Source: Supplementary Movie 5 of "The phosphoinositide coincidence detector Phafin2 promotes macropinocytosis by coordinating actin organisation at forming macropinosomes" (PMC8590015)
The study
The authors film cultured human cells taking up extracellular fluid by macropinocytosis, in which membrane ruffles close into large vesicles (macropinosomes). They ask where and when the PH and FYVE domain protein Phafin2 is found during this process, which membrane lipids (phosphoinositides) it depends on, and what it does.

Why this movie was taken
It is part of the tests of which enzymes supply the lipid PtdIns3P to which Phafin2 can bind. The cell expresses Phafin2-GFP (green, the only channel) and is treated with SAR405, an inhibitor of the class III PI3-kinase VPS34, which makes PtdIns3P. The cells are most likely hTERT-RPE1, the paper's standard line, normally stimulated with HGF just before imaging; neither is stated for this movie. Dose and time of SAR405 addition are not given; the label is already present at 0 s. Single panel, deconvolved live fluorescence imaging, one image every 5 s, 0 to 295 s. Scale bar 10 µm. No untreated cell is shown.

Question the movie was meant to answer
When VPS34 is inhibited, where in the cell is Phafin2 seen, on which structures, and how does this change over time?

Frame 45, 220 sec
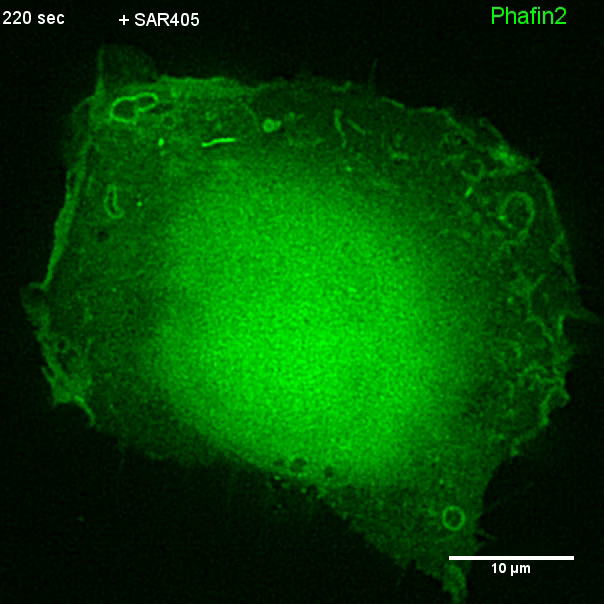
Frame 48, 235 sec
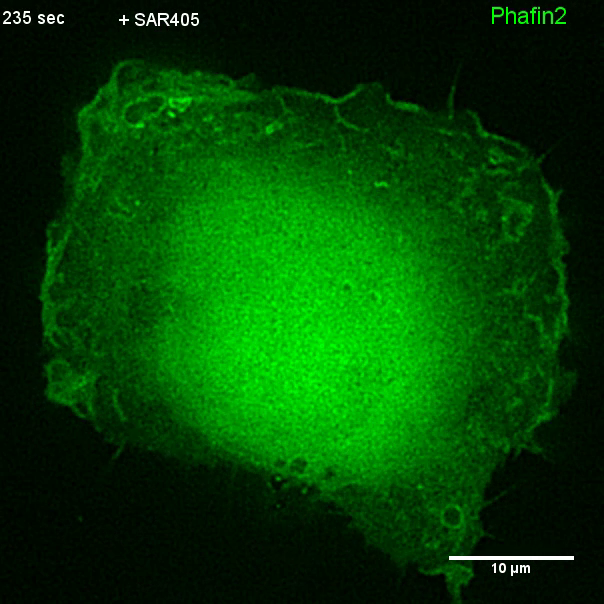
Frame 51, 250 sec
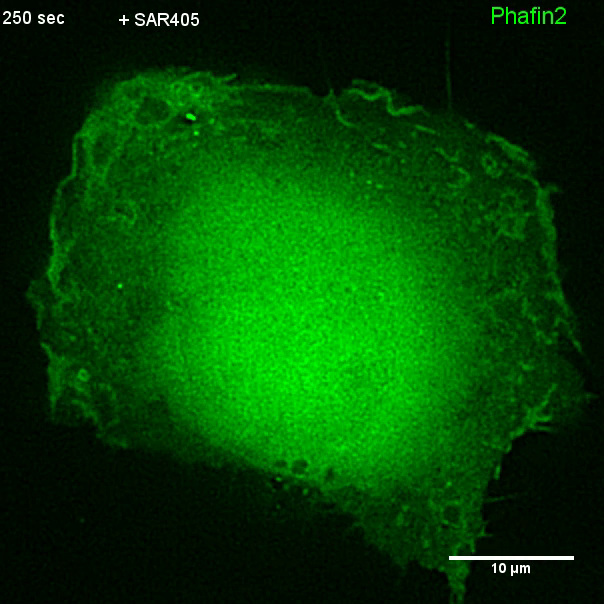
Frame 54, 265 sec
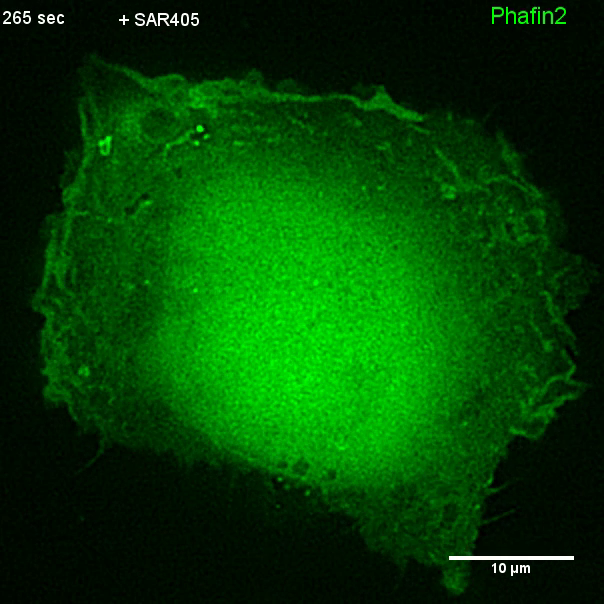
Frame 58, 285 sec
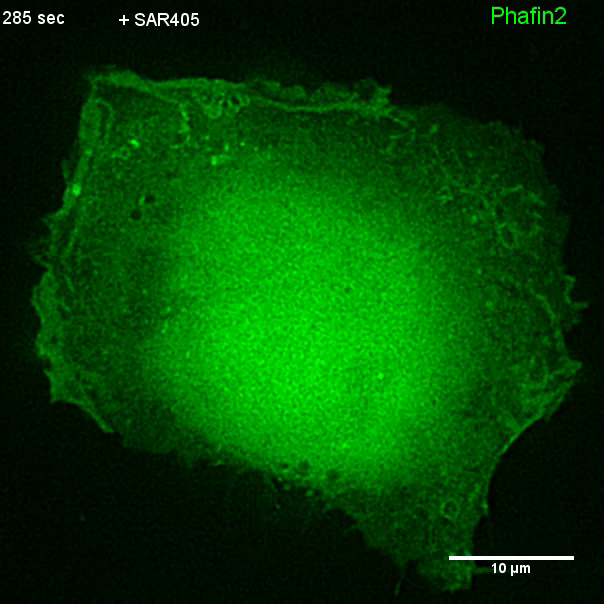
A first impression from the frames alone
Phafin2 may be sorted off the large macropinosome into a crumpled domain rather than simply dissociating. Seen: as the rim of the paired vesicle dims (230-235 s), a bright crumpled patch appears directly beside the end where its smaller lobe lay. The patch becomes a small ring at 240 s and a compact spot from 245 s. By 260 s a thin bent process about 3 µm long lies beside the spot, and it breaks into spots by 285 s. The large lumen stays but has no rim. Inference: Phafin2-bearing membrane could have collapsed or been pinched off from one lobe, been compacted and drawn into a tubule, leaving the main vesicle bare. Loss of Phafin2 would then be partly membrane sorting. Related work links Phafin2 to tubules on macropinosomes through JIP4, so tubulation itself would not be surprising, but tubulation with VPS34 inhibited would be. An independent new macropinosome beside the old one is the simpler reading.

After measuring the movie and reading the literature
Bright patch beside fading vesicle is probably separate
As one freshly swallowed vesicle loses its Phafin2 coat, a bright crumpled patch appears next to it, but the vesicle does not shrink and a similar patch arose earlier in that corner without such a vesicle, so the patch is more likely a neighbouring membrane fold than coat shed from the vesicle.

What is not tested comes first. This movie has one channel, one plane and 5 s steps. It holds no membrane marker, fluid dye or photoactivation, so nobody can follow membrane from the vesicle into the patch. The claims below concern one event in one cell.

A newly formed macropinosome wears Phafin2 briefly and then loses it. The first reader asked whether one large paired vesicle, with VPS34 inhibited, shed its coat as a crumpled domain drawn into a tubule. The parts exist. The rim fades from 215 s, a patch appears at its right end at 230 s, a spot is prominent from 245 s and a bent process of about 3.6 um peaks at 260 s.

The chain linking them is not supported. As the patch appears, the vesicle keeps both lobes and its area rises from 4.8 to 5.8 um2. At 230 s the rim is equally bright near and far from the patch. The spot coexists with patch and ring, and the process is not seen joined to the vesicle. The same corner made a larger patch from a line at 140-185 s with no large dimming donor (25.9k against 20.4k), and a bright patch stood at the same place at 195-200 s. By eye, 5 of 8 dimming vesicles have no large bright structure arising beside them and 3 of 8 do. I therefore favour a neighbouring ruffle-derived structure, at about 75%.

Some evidence goes the other way. Rim loss and patch gain are similar in size, and the two touch closely from 235 s, where the rim cannot be measured separately. My base rate of 40% includes ordinary rims and ruffles. In untreated Movie 1 a Phafin2 patch turns into a rod, but the membrane-marker test beat all shifted controls in only 5 of 7 frames.

Uneven loss does occur once. In Movie 3, one untreated macropinosome gathers Phafin2 at one pole: the cap rises from 28k to 76k in 20 s as the rest empties, though total signal then halves by 30 s. The cap disappears at 45-50 s, still at the vesicle, with no tubule. Fig. 3c displays it and the Discussion proposes asymmetric release. An adjacent small vesicle would look alike.

The source plots SAR405 only as a mean rim curve (Fig. 3m). The JIP4 tubule route is a poor precedent, because JIP4 is absent from nascent macropinosomes and displaced by SAR405.

A side note: two rings touching at 210 s lose their septum by 230 s (151 to 88). If real fusion, this conflicts with Fig. 1f, but a single bent vesicle fits too.

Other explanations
1) Sorting of Phafin2-bearing membrane off the vesicle into patch and tubule (about 8%). For: coincidence in place, time and amount; 3 of 8 dimming vesicles have a bright neighbour; Movie 3 cap. Against: no loss of lobe area, symmetric dimming at 230 s, spot independent of ring, process not attached, a larger patch without donor.
2) Redistribution of Phafin2 along the rim by lipid or actin asymmetry, without membrane leaving (about 7%). For: Movie 3, where total excess is 152k, 161k, 160k, 149k, 137k at 0-20 s while the cap rises 28k to 76k and the rest falls 124k to 61k. Total then falls to 92k at 25 s and 70k at 30 s, so much signal is also simply lost. Against: here the patch is outside the rim.
3) Out-of-plane part of the same vesicle (about 7%). For: single plane. Against: nearby structures stay sharp and the lumen stays in view.
4) Display or deconvolution artefact (about 3%). The dark halo round the spot is probably ringing, but patch and process last several frames.

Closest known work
Nearest, opened: PMC8590015 (source). Same: Phafin2 bursts on irregular ruffle-derived vesicles, a polar cap in Fig. 3c, a proposed gradient. Different: no domain leaving the rim is described. Left as new: nothing established; only the undiscussed cap of one vesicle.
PMC8325962 (opened, passages): Phafin2 recruits JIP4 to tubulating subdomains of early macropinosomes; JIP4 does not join Phafin2 on nascent ones, and SAR405 displaces both. That tubule route is not expected here.
PMC8203412 (opened, passages): in RAW264 macrophages, Rab10-positive premacropinosomes become tubules instead of vesicles; different cell and marker.
PMC8355319 (title and abstract only): ruffle collisions make macropinosomes.

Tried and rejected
Lobe loss by area: absent. Rim asymmetry: none at 230 s; later frames contaminated. Ring-to-spot continuity: refuted by coexistence. Process growing from the vesicle: not seen.
Base rate: before 215 s, a bright object of at least 3.9k lies within 2.5 um of a random corner point in any four consecutive frames 40% of the time (31 of 43 frames contain one). It counts vesicle rims and edge ruffles, so it overstates crumpled patches.
Automatic tracking of seven other dimming vesicles worked only for the top one (rim 104 to 9, no object of at least 3.9k nearby); it lost the others, so 5 of 8 is a count by eye.
Movie 1 membrane marker: red in the Phafin2-bright mask is 95-108 against 70-79 (SD 7-12) at large shifts, but exceeds every shifted value in only 5 of 7 frames; the mask may include a nearby vesicle rim and the near-zero shift was the best of several. Membrane origin there is likely, not proved.
Rim-loss against patch-gain balance: not used as proof of transfer either way.

